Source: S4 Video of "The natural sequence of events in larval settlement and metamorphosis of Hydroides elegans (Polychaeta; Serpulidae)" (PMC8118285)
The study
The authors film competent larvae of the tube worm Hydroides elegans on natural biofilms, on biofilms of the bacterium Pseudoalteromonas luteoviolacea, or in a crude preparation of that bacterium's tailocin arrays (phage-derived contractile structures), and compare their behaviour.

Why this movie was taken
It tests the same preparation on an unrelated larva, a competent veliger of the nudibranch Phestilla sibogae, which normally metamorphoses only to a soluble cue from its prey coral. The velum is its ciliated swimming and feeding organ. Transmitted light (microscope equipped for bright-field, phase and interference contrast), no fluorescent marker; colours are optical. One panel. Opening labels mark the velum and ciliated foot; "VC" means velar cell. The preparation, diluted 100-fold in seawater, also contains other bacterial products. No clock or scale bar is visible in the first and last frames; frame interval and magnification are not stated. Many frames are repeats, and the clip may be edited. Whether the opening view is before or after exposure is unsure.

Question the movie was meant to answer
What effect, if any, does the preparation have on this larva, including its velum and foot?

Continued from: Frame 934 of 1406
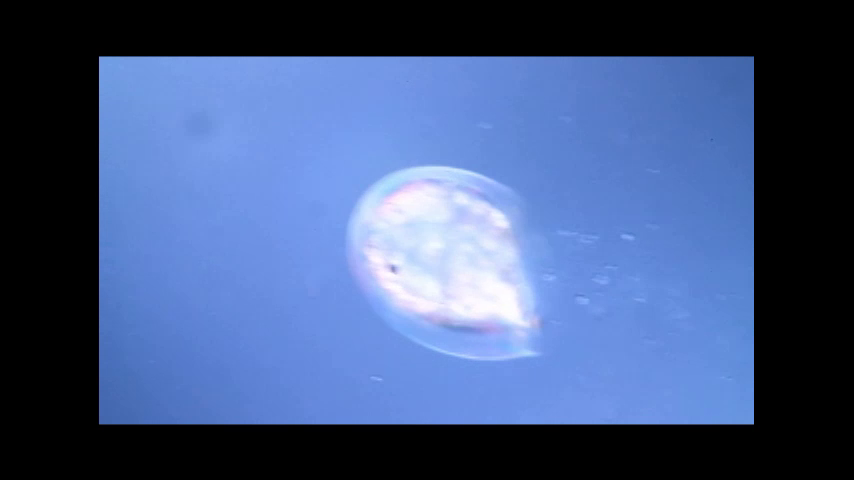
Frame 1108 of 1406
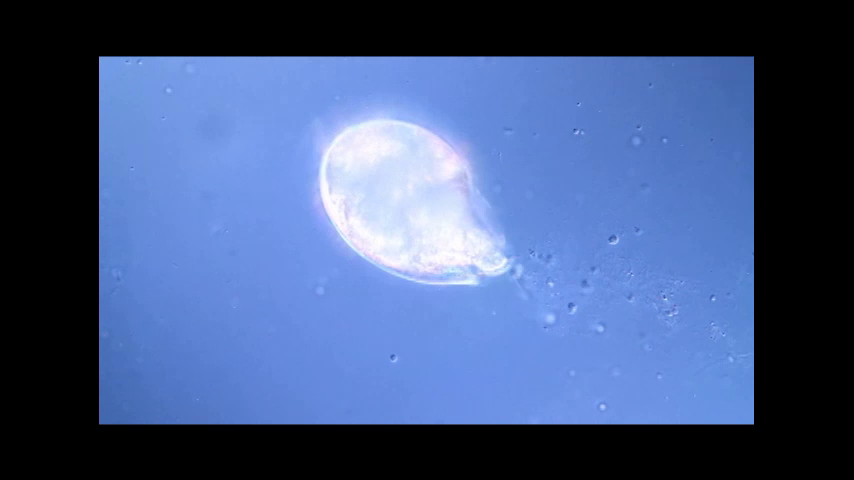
The larva relaxes partly out of its withdrawal and appears to release a ciliated cell from the aperture. Tissue creeps to the shell lip while the animal stays nearly in place. A rounded body then stands apart from the tissue where, three frames earlier, only a small bulge showed. It shifts about, with faint thread-like streaks near it, and stays in the water as the shell moves off, ending about a quarter of a shell length from the tissue. It is out of focus, so it could have slid into view from behind, but its continuous path from the aperture is the best evidence yet for shedding. Its jerky movement hints that its cilia still beat.

Late in the interval the tissue emerges as a short, rounded knob, and a second small body trailing a faint strand appears at its tip. The strand could be matted cilia or mucus. The knob keeps a smooth, continuous edge.

The eye stays deep, about two-thirds to three-quarters of a shell length behind the lip, while this tissue advances. The foot is therefore probably emerging alone, with head and velum still inside, and the freed cell may have been expelled from the folded velum. The larva also moves away from the loose bodies, which barely shift, and turns. The body remains inside an intact shell.

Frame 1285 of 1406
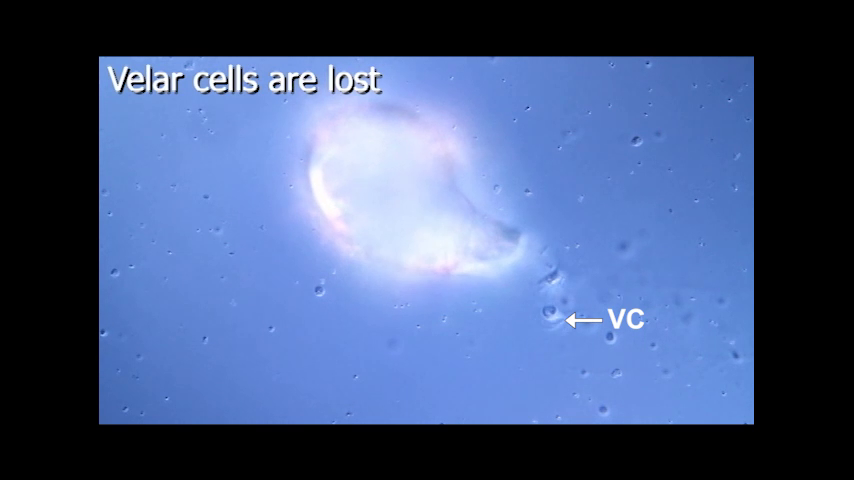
The exposed larva has lost cells from its velum, as the authors' title and "VC" arrow now state, and the cells themselves support this. As focus moves from the larva to the material beside its aperture, two rounded bodies resolve, each bearing long, curved, thread-like processes. One, beside the tissue, is the small body with the faint strand, so that strand was probably cilia rather than mucus. The other, marked VC, is the body I followed out from the aperture. These fit velar cells still carrying their long compound cilia better than bacteria or preparation debris.

The labelled cell's threads sweep from one side of it to the other between nearby frames, while small bodies around it stay put. A detached cell can beat as long as it has ATP, so these cilia are probably still active, although rotation of the cell contributes to the change.

Velar cells also detach in normal metamorphosis, usually hours after the coral cue, so loss this early, with the body still in its shell, points toward injury. Tailocin puncture is plausible: in another animal, Hydroides larvae, these arrays bind cilia and form pores in their membranes [PMC11796346]. Other bacterial products remain candidates. The blurred larva hides how much velum remains.

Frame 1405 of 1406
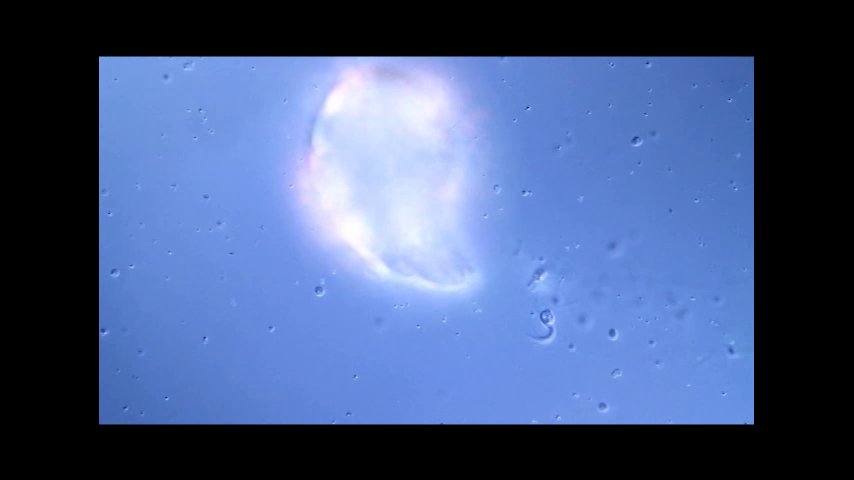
The detached velar cell is probably still alive, with cilia that beat in wide sweeps and then settle. Its long cilia curl, splay into several strands, fold and swing right around the cell while the body rocks and tumbles nearly in place. For about the last 30 frames they hold one hook shape, and mainly their tips flicker. Neighbouring bodies stay fixed and sharp, so focus or a broad current explains this poorly, although tumbling adds to it. Beating needs ATP, so this cell has probably not lysed. The late hook could be a pause, a calcium-induced arrest or the start of running down, and the clip ends too soon to tell. If tailocins act here, they may have loosened the cell's attachments, or caused sublethal damage that made the epithelium release it, rather than bursting it outright.

The larva steadily swings its aperture away, and the gap widens without the cells following, so no tether is evident. Remaining cilia, muscle or drift could turn it.

The clip ends with the blurred body apparently still in its shell: velar cells are lost, but complete metamorphosis is not shown. Without an untreated control or purified arrays here, the responsible component stays uncertain.

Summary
A competent *Phestilla* veliger swims with large ciliated velar cells, crawls on its foot, and uses its retractor muscle to pull both into the shell. In the opening held image (frames 1 to 241), velum and foot are extended and apparently intact. The title then places the exposed larva at 23 minutes; no clock times later events.

The exposed animal first shows its foot out and its eye halfway back in the shell (388). It brings its head forward and swims with a ciliated tuft, probably velum, projecting (by 475). It then pulls that tuft in within about three frames and stops (by 490). Small bodies trail from the foot tip, captioned as lost cilia and epithelial cells (496–526). The foot withdraws in about six frames (607–613), partly re-extends (to 793), withdraws equally fast (832–838) and re-emerges as a knob (by 1108). Its muscles therefore still work.

A rounded body leaves the aperture (about 1033) and later resolves as the labelled velar cell, whose cilia sweep widely and then hold a hook (to 1405). The shell stays occupied throughout. Loosening of exposed epithelium fits best, but its molecular cause is not visible.

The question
The movie answers this largely for the velum. Ciliated cells that fit velar cells, and that the authors label so, lie free beside the animal (1144–1405). One can be followed back to the aperture, so its release is probably caught, though out of focus. How much velum remains is never clear.

The foot probably also loses small cells or cilia at its tip, though focus changes then too. It keeps its muscle contraction and a continuous edge. The main cloud of loose bodies was present when the exposed larva first appeared, so its origin is not shown.

No shell exit occurs, so complete metamorphosis is not shown. Early loss favours injury over normal induction. Captions in the paper's companion film also report cilia and cell loss in exposed *Hydroides* trochophores too young to metamorphose, which points the same way. In other work the arrays bind and perforate *Hydroides* larval cilia [PMC11796346]. Without an untreated *Phestilla* control or purified arrays, tailocins cannot be singled out here.

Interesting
1. A detached velar cell's long cilia sweep widely until about frame 1375, then hold a hook with mainly tip flicker, while neighbours stay fixed. It probably still has ATP, so its attachments may have failed before its membrane did. I am fairly sure the cilia were active; tumbling contributes. High-speed imaging with a membrane-impermeant dye would test beating and integrity.

2. The larva withdraws in the usual order, velum first (487–490) and foot later (607–613), and its eye retreats from about a quarter to a half to three-quarters of a shell length behind the lip. Later the foot re-emerges while the eye stays deep, so the velum probably stays hidden. This could be a defence of irritated epithelium. I am fairly sure of the order and unsure of the cause. Counting retractions in treated and untreated larvae, or in heat-inactivated preparation, would test it.

3. The labelled velar cell seems to leave while head and velum are still inside the shell (1033). Velar cells may therefore come loose in the folded velum and be expelled as the foot pushes out. This is tentative, because the cell is out of focus when it appears. Through-focus filming of the aperture would test it.

